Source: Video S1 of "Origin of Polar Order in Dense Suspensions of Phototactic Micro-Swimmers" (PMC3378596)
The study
The authors confine dense suspensions of the wild-type biflagellate green alga Chlamydomonas reinhardtii in a PDMS microfluidic channel, film them with and without a light stimulus at different cell densities, and measure the velocity field by particle image velocimetry.

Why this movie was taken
It is the example with the light stimulus; a companion movie shows cells without it. The algae were light adapted beforehand. The stimulus is a green LED at one end of the channel; green arrows drawn on the image mark it. Top panel: bright-field view under red light, x6 objective, no fluorescent marker; cells appear dark and are about 10 µm across. Bottom panel: cell density along the channel's main axis, in cells/cm3 (scale 0 to 2 x 10^8), against position X (about 0 to 750 µm). Recording was at 30 frames per second; no clock is printed and the playback speed is not stated.

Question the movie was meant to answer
How do the swimming and the distribution of the algae along the channel behave over time in relation to the light stimulus?

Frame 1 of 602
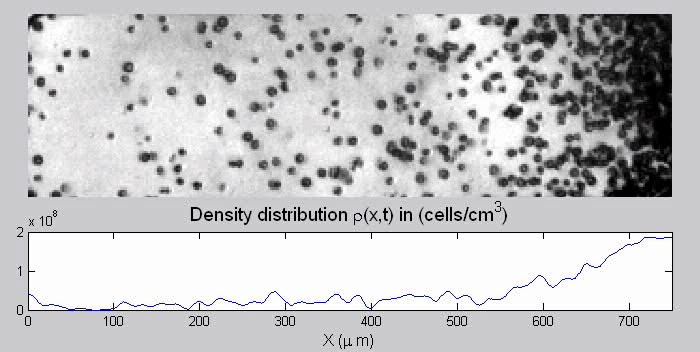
Each dark body is a *Chlamydomonas* cell, a single alga about 10 µm across that pulls itself forward with a breaststroke of two flagella. In earlier work, the cell was found to roll as it swims, so its eyespot scans the surroundings. Channelrhodopsins in the membrane over the eyespot turn light into a photocurrent, and the resulting calcium signals alter the balance between the two flagella, steering the cell toward or away from the source. Green light drives this pathway well, whereas the red imaging light should barely excite it. The experiment asks how this steering redistributes a crowded population, in which cells also collide and stir shared fluid.

The population is already strongly polarized. Cells are sparse and mostly separate along much of the channel, mostly below 0.5 x 10^8 per cm3, then crowd beyond about 550 µm into an overlapping mass near 1.9 x 10^8. That is roughly 10% cell by volume if cells are 10 µm spheres, though overlap makes the plateau uncertain. Random swimming alone should flatten such a gradient, so earlier phototaxis probably built it, although uneven loading is possible. No stimulus arrows are drawn, so the LED is presumably off. One still frame cannot show whether the cells are holding, gathering or dispersing.

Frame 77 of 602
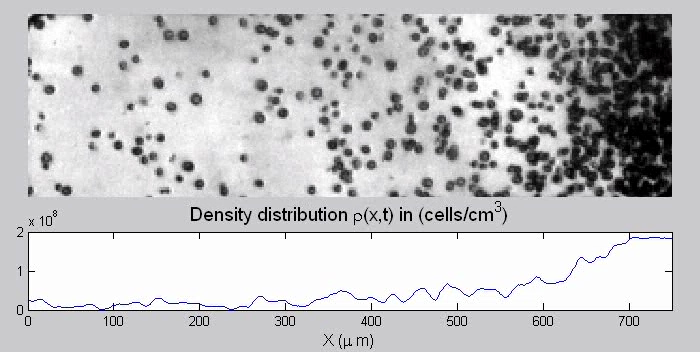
The crowd holds its place although its swimmers have no common heading. Among algae that can be followed one by one outside the dense mass, about 38% swim within 60 degrees of the direction away from the packed end and 25% toward it, with no clear net drift. The profile stays steep: still mostly below 0.5 x 10^8 per cm3 over the sparse half and about 1.9 x 10^8 at the packed end, and the 1 x 10^8 level stays near 630–640 µm. That plateau has the same height whenever the image goes black, so it probably marks the limit of the measurement and could hide changes in packing.

The one modest trend is that cells become slightly more numerous just outside the crowd, at about 500 to 560 µm, either leaking out of the mass or queuing at its edge.

If playback is real time, about 2.5 s have passed and the followed cells swim at a median of about 75 µm/s, close to published *Chlamydomonas* speeds (PMC5471259, PMC7616094), which supports that reading. Free swimmers at this speed should have spread visibly. A persisting bias toward this end is not seen in the sparse regions, so collisions that trap cells inside the mass probably slow dispersal, though cells there cannot be followed. No stimulus arrows have appeared, so a response to the LED cannot yet be claimed.

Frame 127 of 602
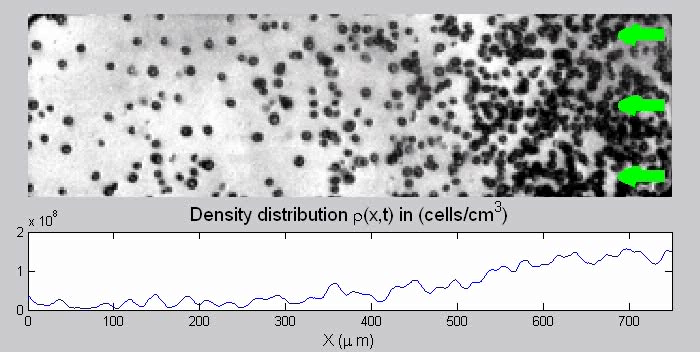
The algae begin turning away from the LED almost as soon as it is marked on, and the crowd then breaks up. The stimulus arrows, absent at frame 79, are drawn at frame 81 at the packed end and point down the channel. Around that moment, frames 79–89, some 59% of swimmers that can be followed head within 60 degrees of the arrows' direction and 18% against it, a bias absent earlier. By about frame 89–95 it includes cells in the sparse region at 150–350 µm. This is negative phototaxis, with eyespot signals probably rebalancing the two flagella to turn each cell.

Density follows more slowly, because turned cells must still swim and squeeze past one another. The crowd stays near its ceiling until about frame 102, then thins to about 1.3–1.5 x 10^8 per cm3 while density rises at 530–620 µm. The 1 x 10^8 level retreats from about 630 to 550 µm, plausible for crowded swimmers. The farthest 150 µm shows neither more cells nor a heading bias yet; the dense crowd may shade it.

The total under the profile rises by about a fifth, so cells hidden by overlap in the saturated mass are probably becoming countable, although some could be entering from outside the view.

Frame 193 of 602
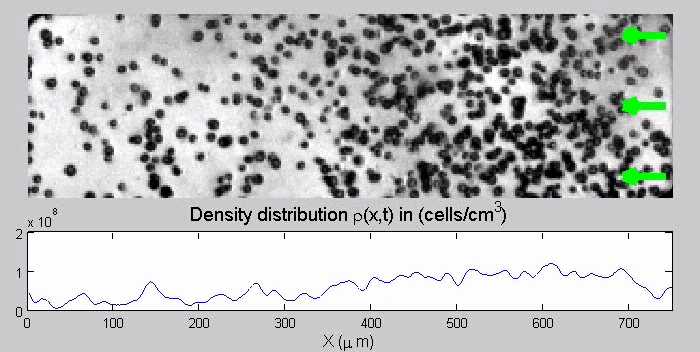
The algae are now streaming away from the LED: of the swimmers that can be followed, about 80% head within 60 degrees of straight away from it and only 3% toward it, at roughly 85–90 µm/s if playback is real time. This is the clearest sign of negative phototaxis. Density beside the arrows falls from about 1.5 to 0.3–0.6 x 10^8 per cm3, with the outermost strip staying below the cells ahead of it from about frame 149. Random spreading from a crowd against a closed end should flatten the gradient, not reverse it, though cells could also leave if the channel continues beyond the view.

The crowd becomes a broad plateau near 0.9–1 x 10^8 between about 400 and 700 µm, while the far 300 µm rises modestly from roughly 0.2 to 0.3 x 10^8. The total under the profile stays roughly constant, so the population is mainly relocating. Its centre moves at only about 30 µm/s and its leading side at about 40–45 µm/s, well below single-cell speed, probably because turning, oblique paths, collisions and some non-swimming cells hold the average back.

The cells stretch out rather than move as a compact band, probably because speeds, turning times and collisions differ between them. They have not yet gathered at the far end.

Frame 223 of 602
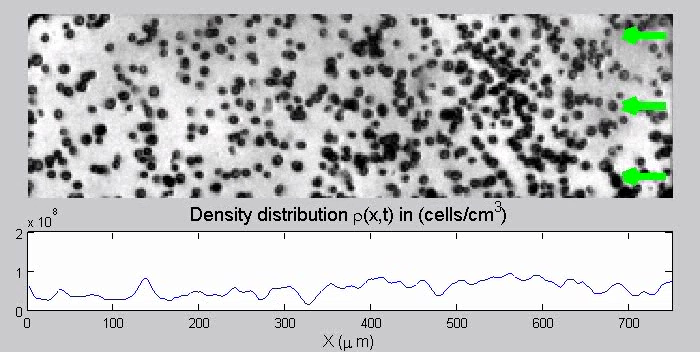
The algae keep swimming away from the LED, fanning out along the channel rather than travelling as a front. About 80% of the swimmers that can be followed head within 60 degrees of straight away from it and 5% toward it, and the population's centre drifts about 43 µm/s if playback is real time. The rear of the plateau recedes: density at about 650–690 µm falls from roughly 0.9–1 to 0.5–0.7 x 10^8 per cm3, and the point where it drops below 0.6 moves about 70 µm. The leading shoulder near 350 µm barely advances, partly because non-swimming cells or other fixed bodies sit at 350–365 µm and raise the count there. The far 300 µm fills slightly, to roughly 0.4 x 10^8.

The plateau thins to about 0.7–0.8 x 10^8. Dense knots within it, such as one near 560–590 µm, gather and loosen within a few frames, so they are probably passing encounters or overlaps rather than lasting aggregates.

The outermost strip has stopped emptying, at about 0.4–0.75 x 10^8. Its cells may be poorly steered, knocked off course or arriving from outside the view. Flattening alone could also come from undirected spreading; the headings and the receding rear are the better evidence for phototaxis.

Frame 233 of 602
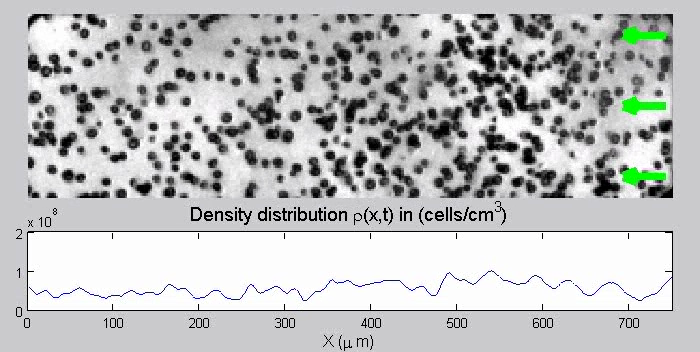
The algae are still redistributing, although over about 0.3 s, if playback is real time, the profile itself barely changes: roughly 0.4 to 0.5 x 10^8 per cm3 in the far 300 µm and 0.6 to 1 x 10^8 across the plateau. The population's centre keeps drifting away from the LED at about 40 µm/s, and most swimmers that can be followed still head that way. Several local crowds shift 10 to 20 µm away from the LED, such as the densest one, from near 560 to 540 µm, though turnover of cells within a crowd could also move its peak. The shoulder near 350 µm does not advance, partly because fixed bodies remain there.

Crowding stays mostly dynamic. The knot near 140 µm disperses within about five frames, and the one near 540 µm opens as its members separate. A clump near 680 µm, beside the channel wall, lasts throughout and shifts only about 10 µm. Its cells are probably impeded by contact with the wall or each other, so some groups outlast the brief encounters described earlier. The persistent crowd at the outermost edge shows that clearance is incomplete.

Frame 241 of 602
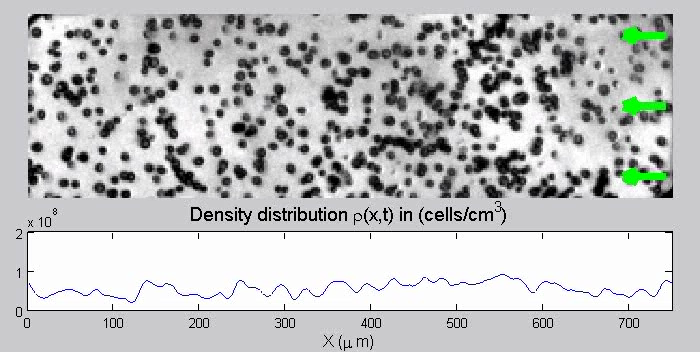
The algae are still spreading out slowly, with little net change over about 0.27 s if playback is real time. Density is roughly 0.2 to 0.8 x 10^8 per cm3 in the far 300 µm and 0.6 to 0.9 x 10^8 over much of the 350–580 µm region. The rear thins modestly, with the 620–690 µm stretch easing from roughly 0.4–0.75 to 0.35–0.55 x 10^8, which fits cells continuing to leave the LED end. The change is close to the local fluctuations.

The densest crowd does not travel steadily: its peak goes from 540 to about 575 and back to 555 µm as its members regroup. The small shift I earlier linked to drift is therefore weak evidence for phototaxis.

Cells also gather into short chains, near 430–490 µm and 165–200 µm. Near-field flows or contacts could line them up, but chance overlap is equally possible. The wall clump near 680 µm still persists, though cells around it rearrange.

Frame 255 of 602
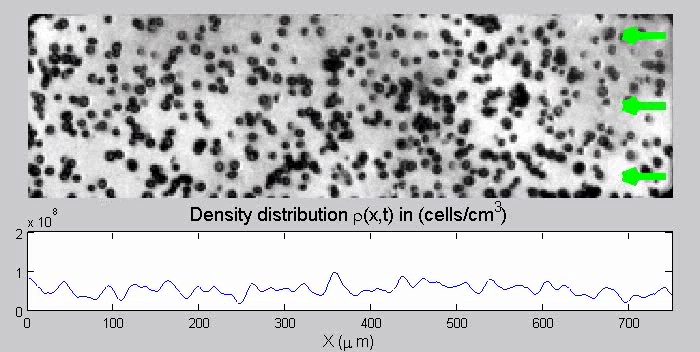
The algae have now almost evened out along the channel, yet most are still steering away from the LED. Of the swimmers that can be followed around this time, about 80% head within 60 degrees of straight away from the light and 3% toward it, and the population's centre drifts at roughly 50 µm/s if playback is real time. The level profile is therefore a moment in a directed migration, as the crowd passes from one end to the other, rather than the end point of random spreading. Over about 0.47 s the broad crowd at 500–580 µm eases from roughly 0.7–0.9 to 0.55–0.8 x 10^8 per cm3. The far 300 µm stays near 0.5 x 10^8 on average, with no clear accumulation yet.

Local groupings turn over much faster than the overall profile. The chain near 165–200 µm compacts into a knot and then loosens, while the one near 430–490 µm dissolves. Cells draw into a new arc beside the wall near 290–340 µm, and a knot near 360 µm, where some bodies stay fixed, lifts the density there to about 1 x 10^8. Crossing paths, brief contacts and overlap in depth probably explain the transient groups. The wall clump near 680 µm has also broken up, so its cells were only delayed, not stuck.

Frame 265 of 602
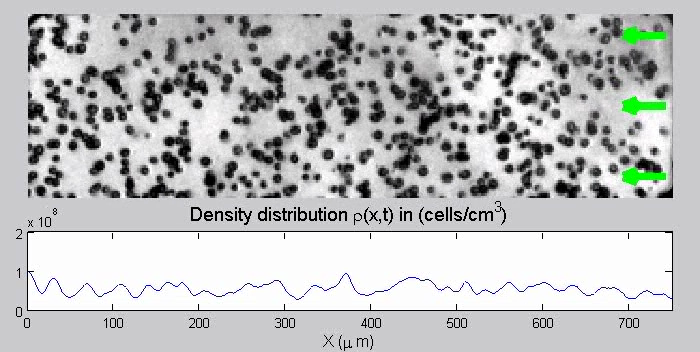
The algae remain nearly evenly spread, at about 0.5–0.6 x 10^8 per cm3 over most of the channel, but they are not swimming at random: about 83% of those that can be followed over this and the following frames head within 60 degrees of straight away from the LED and almost none toward it. The outermost 50 µm on the lit side stays thin, at roughly 0.3–0.5 x 10^8, as expected if cells leave it and few return. The far edge reads about 0.8 to 1 x 10^8, but the last 10–20 µm there already read some 0.2 x 10^8 above their neighbours before the LED came on, so most of this excess is an edge effect and not yet phototactic gathering.

Local structure turns over within 0.33 s, if playback is real time. The gap near 250 µm fills, the knot near 570 µm and the arc beside the wall at 290–340 µm disperse, and a new knot near 140–150 µm tightens and then loosens into a ring. Cells near 360 µm separate and regroup near 370 µm, slightly toward the LED. A looser crowd at 440–480 µm outlasts these encounters, probably through continual exchange of members or mutual obstruction.

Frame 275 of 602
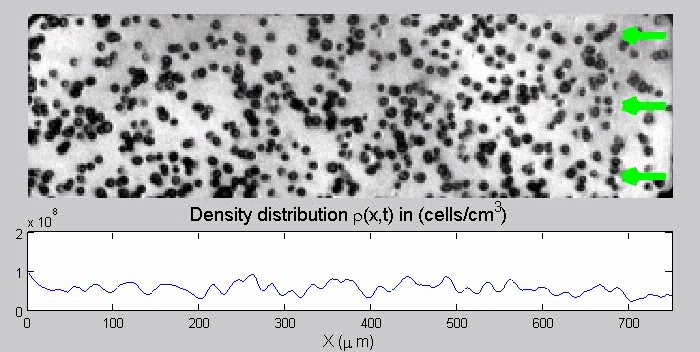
The algae hold a nearly even distribution over about 0.33 s, if playback is real time, while their swimming stays strongly directed: most of those that can be followed head away from the LED, almost none toward it, and the population's centre drifts at some 30 µm/s. Density at the far edge dips to about 0.8 and returns to 0.95 x 10^8 per cm3; that strip always reads slightly high, so it shows no phototactic accumulation yet. The outermost 50 µm beside the LED stays thin, at roughly 0.25–0.45 x 10^8, so cells are not refilling it, as continued steering away from light predicts.

Cells continue to reshuffle within this near-balance. The ring near 140–150 µm collapses into a chain and breaks up within a few frames, while a looser group assembles near 70–100 µm. Others crowd near 240–270 µm, partly against the side wall, lifting density there to 0.9–1 x 10^8 from about frame 268 onward. Wall contact and mutual obstruction probably slow these cells, although converging paths could also explain the crowd.

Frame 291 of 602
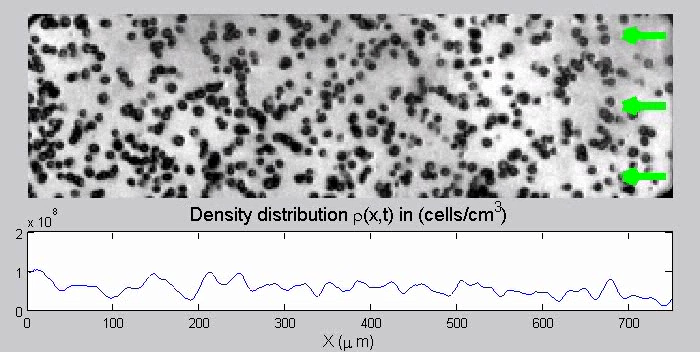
The algae are now tilting away from the LED, weakly in local density but clearly as a population: the centre of the distribution drifts some 40 µm/s if playback is real time, and about 80% of swimmers that can be followed around this time head within 60 degrees of straight away from the light. Over about 0.53 s the outermost 40 µm on the lit side thins from roughly 0.3–0.45 to 0.15–0.35 x 10^8 per cm3. The strip at the far edge dips to about 0.8 by frame 283, then recovers to about 1.05 and widens to some 20 µm, beginning to exceed the slight excess that strip always shows. Loss at one end and gain at the other fit continued negative phototaxis, although a new crowd near 680 µm, at 0.8 x 10^8, runs against a simple tilt.

Local crowds differ in lifetime. Cells near 360 µm bunch to about 1.05 x 10^8, then scatter by frame 291, whereas the crowd at 240–270 µm persists and splits into peaks near 215 and 250 µm. Short chains also form and break up, including a new one near 190–225 µm. Contacts and near-field flows could align these cells, but chance crossings remain possible.

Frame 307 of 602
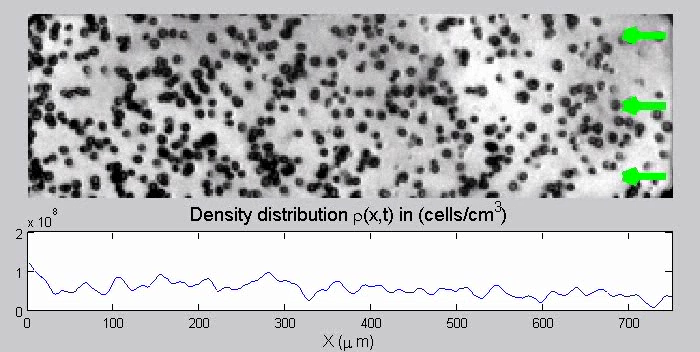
The algae now show a weak but broader tilt away from the LED, which fits continued negative phototaxis. Density averages roughly 0.6–0.7 x 10^8 per cm3 over the far 300 µm against about 0.4 x 10^8 over the lit 200 µm. The crowd near 680 µm, which ran against this tilt, eases from 0.8 to about 0.55 x 10^8. Cells at the far edge fall to about 0.9 by frame 294 and then reach about 1.2 x 10^8, though only in a narrow strip, so edge crowding or chance could contribute. All this spans about 0.53 s if playback is real time. Random spreading should level the profile rather than slope it, but the slope remains close to the local fluctuations.

Local crowding still follows encounters rather than the light alone. The chain near 190–225 µm disperses, while cells gather at 260–300 µm, with a dense knot close to the side wall. Collisions and wall contact probably delay them there, partly countering phototactic drift.

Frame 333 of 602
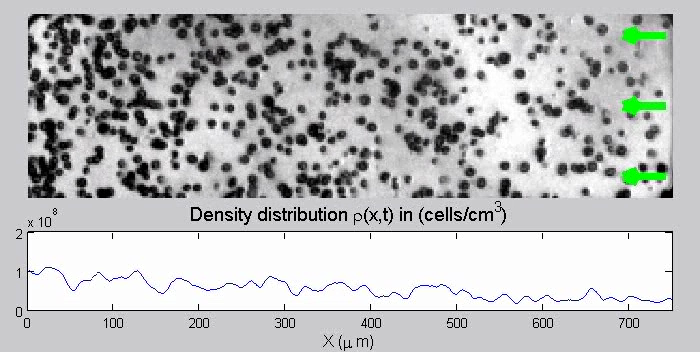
The algae are now tilting clearly away from the LED, the strongest sign since the profile levelled that negative phototaxis is still steering them. Over about 0.87 s, if playback is real time, density across the far 150 µm rises from roughly 0.6 to 0.85 x 10^8 per cm3, while the lit 200 µm thins from about 0.4 to 0.3. Gain and loss are similar in size, so cells are mainly relocating, with a net drift of some tens of µm/s. Random spreading would not steepen an already level profile.

Cells at the far edge no longer form only a narrow strip: the region near 1–1.1 x 10^8 widens to about 45 µm, with a dense group near one side wall. New arrivals probably queue behind cells slowed by crowding or by a boundary, though no end wall is visible.

The crowd near 540 µm disperses by frame 320. The density peak at 260–300 µm persists although its wall-side knot opens, so its membership is probably turning over.

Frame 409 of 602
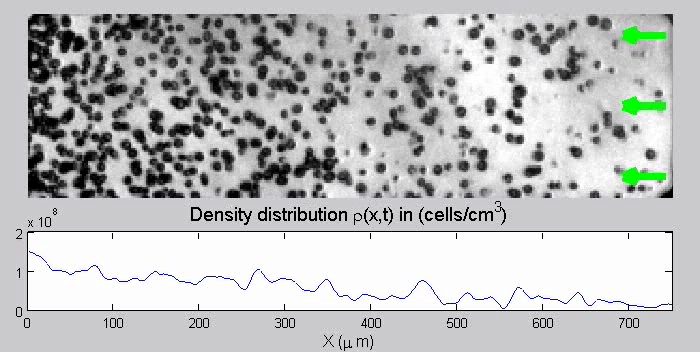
The algae have built a clear gradient away from the LED, now the reverse of the starting crowd though looser, so negative phototaxis is still moving the population. Most swimmers that can be followed, about 60%, still head within 60 degrees of straight away from the light and 9% toward it. Yet the population's centre now drifts at only about 15 µm/s if playback is real time, less than half its earlier pace, because cells that reach the far end can go no further in view and headings have become somewhat less uniform. Density averages about 0.9 x 10^8 per cm3 across the far 300 µm, while the 100 µm nearest the LED falls from about 0.3 to 0.15. The total stays roughly constant, pointing to relocation.

Cells at the far edge pack to about 1.5 x 10^8 by frames 371–381, then hold there in a layer only 20–30 µm deep. This is below the earlier ceiling, so saturation need not explain the pause. Cells probably jam there against each other or an unseen boundary, with arrivals queuing behind.

Clearance remains uneven: stragglers group near 460 and 640 µm, perhaps delayed by encounters or weakly steered. One large round body near 575 µm keeps its place while neighbours pass or briefly gather against it, so it is probably a non-swimming or adhering cell.

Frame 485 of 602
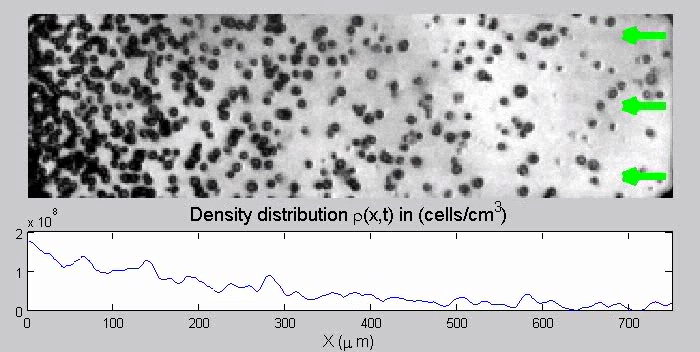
The algae are still swimming away from the LED, and the crowd opposite it is now packing more tightly, as continued negative phototaxis predicts. About 70% of swimmers that can be followed head within 60 degrees of straight away from the light and 7% toward it, mostly in the sparse half; in the dense half the bias is harder to detect, where crowding scatters cells and makes them hard to follow. The pause at the far edge has ended: density there dips to about 1.35 x 10^8 per cm3 by frame 434, then climbs to about 1.8, near the starting plateau. Measurement saturation and overlapping cells could again hide further packing. Behind it, the 200–300 µm stretch thins from roughly 0.8 to 0.6 x 10^8, and the trailing shoulder recedes by about 110 µm, some 45 µm/s if playback is real time, although the population's centre moves at only about 15 µm/s.

The profile's total falls by perhaps 10%, so some cells may be hidden by overlap or have left the view.

The gradient remains broad, probably because collisions and imperfect steering oppose the drift. The group near 460 µm disperses, and the large round body near 575 µm holds its place after cells that had gathered against it leave. The outermost 50 µm stays near 0.15 x 10^8 without clearing fully; some of these cells may be weakly steered or adhering.

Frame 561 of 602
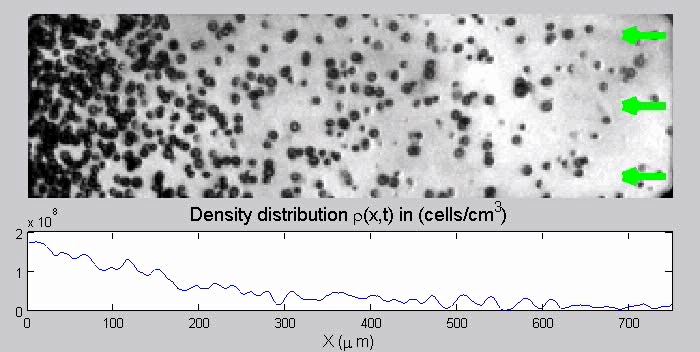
The population is settling: steering away from the LED persists through most of this interval, but it no longer moves the crowd much. The few swimmers that can be followed in the sparser regions still mostly head away from the light until about frame 555, roughly 75–90% of them, yet the population's centre drifts at only about 5 µm/s if playback is real time. Most cells have already reached the packed end, where arrivals probably queue behind jammed cells. In the last frames before 561 the shared heading begins to weaken. Over about 2.5 s cells at the far edge stay near 1.65–1.8 x 10^8 per cm3, while the zone above about 1.4 grows from roughly 30 to 50–60 µm, although saturation may hide some packing. It is supplied mainly from just behind, where density over 180–300 µm falls from about 0.7 to 0.5.

Between 300 and 500 µm, cells still rearrange but average about 0.35, as expected if departures and arrivals nearly balance.

The large round body near 575 µm, about half again as wide as its neighbours, still has not moved while others pass and briefly touch it, so it is probably an adhering or non-swimming cell rather than a weakly steered swimmer.

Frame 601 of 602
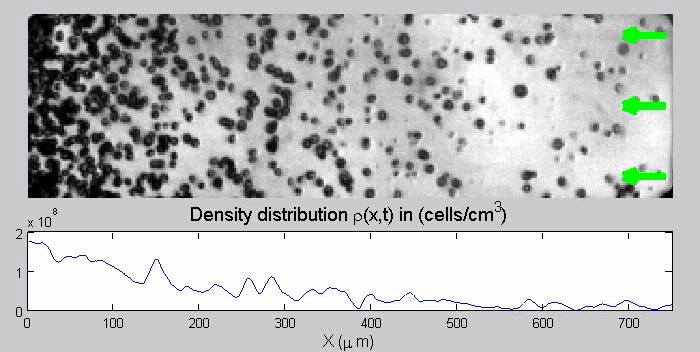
The algae have stopped migrating, and their swimming no longer shows a clear bias away from the LED. Of the swimmers that can be followed outside the packed layer in roughly the last second, about a third head within 60 degrees of straight away from the light and a fifth toward it, and several cells in the sparse half visibly swim toward the LED although its arrows are still drawn. They still move at roughly 65–85 µm/s if playback is real time, so they have lost their common direction, not their motility. Steering may have weakened through acclimation to the light, which in other work lowers or even reverses *Chlamydomonas* phototaxis over some ten to tens of seconds (PMC5471259). The light could also have dimmed unmarked, or the cells left behind could simply be the poorly steered ones.

The profile nevertheless holds over about 1.3 s: cells at the far edge stay near 1.7–1.8 x 10^8 per cm3, density falls to about 0.5–0.6 beyond 200 µm, and the 200 µm nearest the LED stays near 0.1. The zone above 1.4 fluctuates between roughly 30 and 70 µm. The starting crowd also held its shape without a common heading, so crowding probably slows dispersal and a static profile need not mean that phototactic drift is balancing reorientation.

Short chains, including one near 285 µm, assemble within several frames, so they probably reflect encounters. The large body near 575 µm still holds its place as a single round cell, which favours an adhering or non-swimming alga.

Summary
*Chlamydomonas* cells swim with two flagella and are known to steer by comparing light at the eyespot as they roll. At first, a motile crowd packs one end at about 1.9 x 10^8 cells/cm3, and swimmers outside it share no clear heading. When the LED arrows appear at that end at frame 81 (about 2.7 s, if playback is real time), swimmers begin turning away from the light within about half a second. The crowd loosens and spreads (frames 102–193, 3.4–6.4 s) and becomes nearly level by frames 255–265 (8.5–8.8 s), although about 80% of followed swimmers still head away from the LED. The slope then reverses: a clear tilt exists by frame 333 (11 s), and the far edge reaches about 1.8 x 10^8 by frame 485 (16 s). By frames 561–601 (19–20 s) the profile is nearly static, and in roughly the last second the swimmers no longer show a clear shared heading. Negative phototaxis best explains the reversal. Collisions, crowding and reorientation probably broaden the distribution and slow its packing.

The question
After the stimulus, the population relocates from the LED end to the opposite end, passing through a level profile. Its centre moves from about 555 to 205 µm, at about 35 µm/s through the middle of the movie, 15 µm/s over frames 333–485 and almost zero at the end, while single cells swim at a median of about 75 µm/s. The movie answers clearly for distribution: compare frames 1, 265, 333 and 601. For swimming, headings are undirected before the LED, strongly biased away from it until about frame 555 (about 80% away and 3% toward at the peak), and nearly undirected at the end. Only cells in sparser regions can be followed, so swimming inside the crowds stays unknown. In the unlit companion movie the density stays level near 0.7 x 10^8 throughout and headings are only mildly biased the same way (about 47% away and 23% toward), so a small background drift is possible but cannot account for the response. Causation still rests on timing, direction and this comparison: there is one stimulus and no marked switch-off. Saturation, overlap and cells crossing the view limit counts; the total rises by about a third as the first crowd opens, then falls again.

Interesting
1. The crowd fans out and stragglers remain, rather than moving as a compact front, and its centre drifts at less than half the swimming speed. Cells may differ in speed or eyespot steering, be stuck, or simply collide (spreading: confident; cause: uncertain). Track individuals in dilute and dense suspensions, and include eyespot or channelrhodopsin mutants.

2. The shared heading fades near the end although the arrows are still drawn, while the gradient survives. Steering may acclimate, as reported over tens of seconds (PMC5471259), poorly steered cells may be left behind, or the light may have changed (loss of bias: fairly sure, few cells; cause: speculative). Record for longer with a logged LED, vary intensity, and give a second stimulus: acclimated cells should respond weakly, and sorted stragglers should differ from cells in the crowd.

3. One large round cell near 575 µm stays put from at least frame 361 to 601 (about 8 s) while neighbours collide with it, and smaller bodies stay fixed elsewhere. It may be adhering, lack working flagella or be preparing to divide (immobility: sure; cause: low confidence). Image its flagella at high magnification, apply gentle flow and follow it through division.

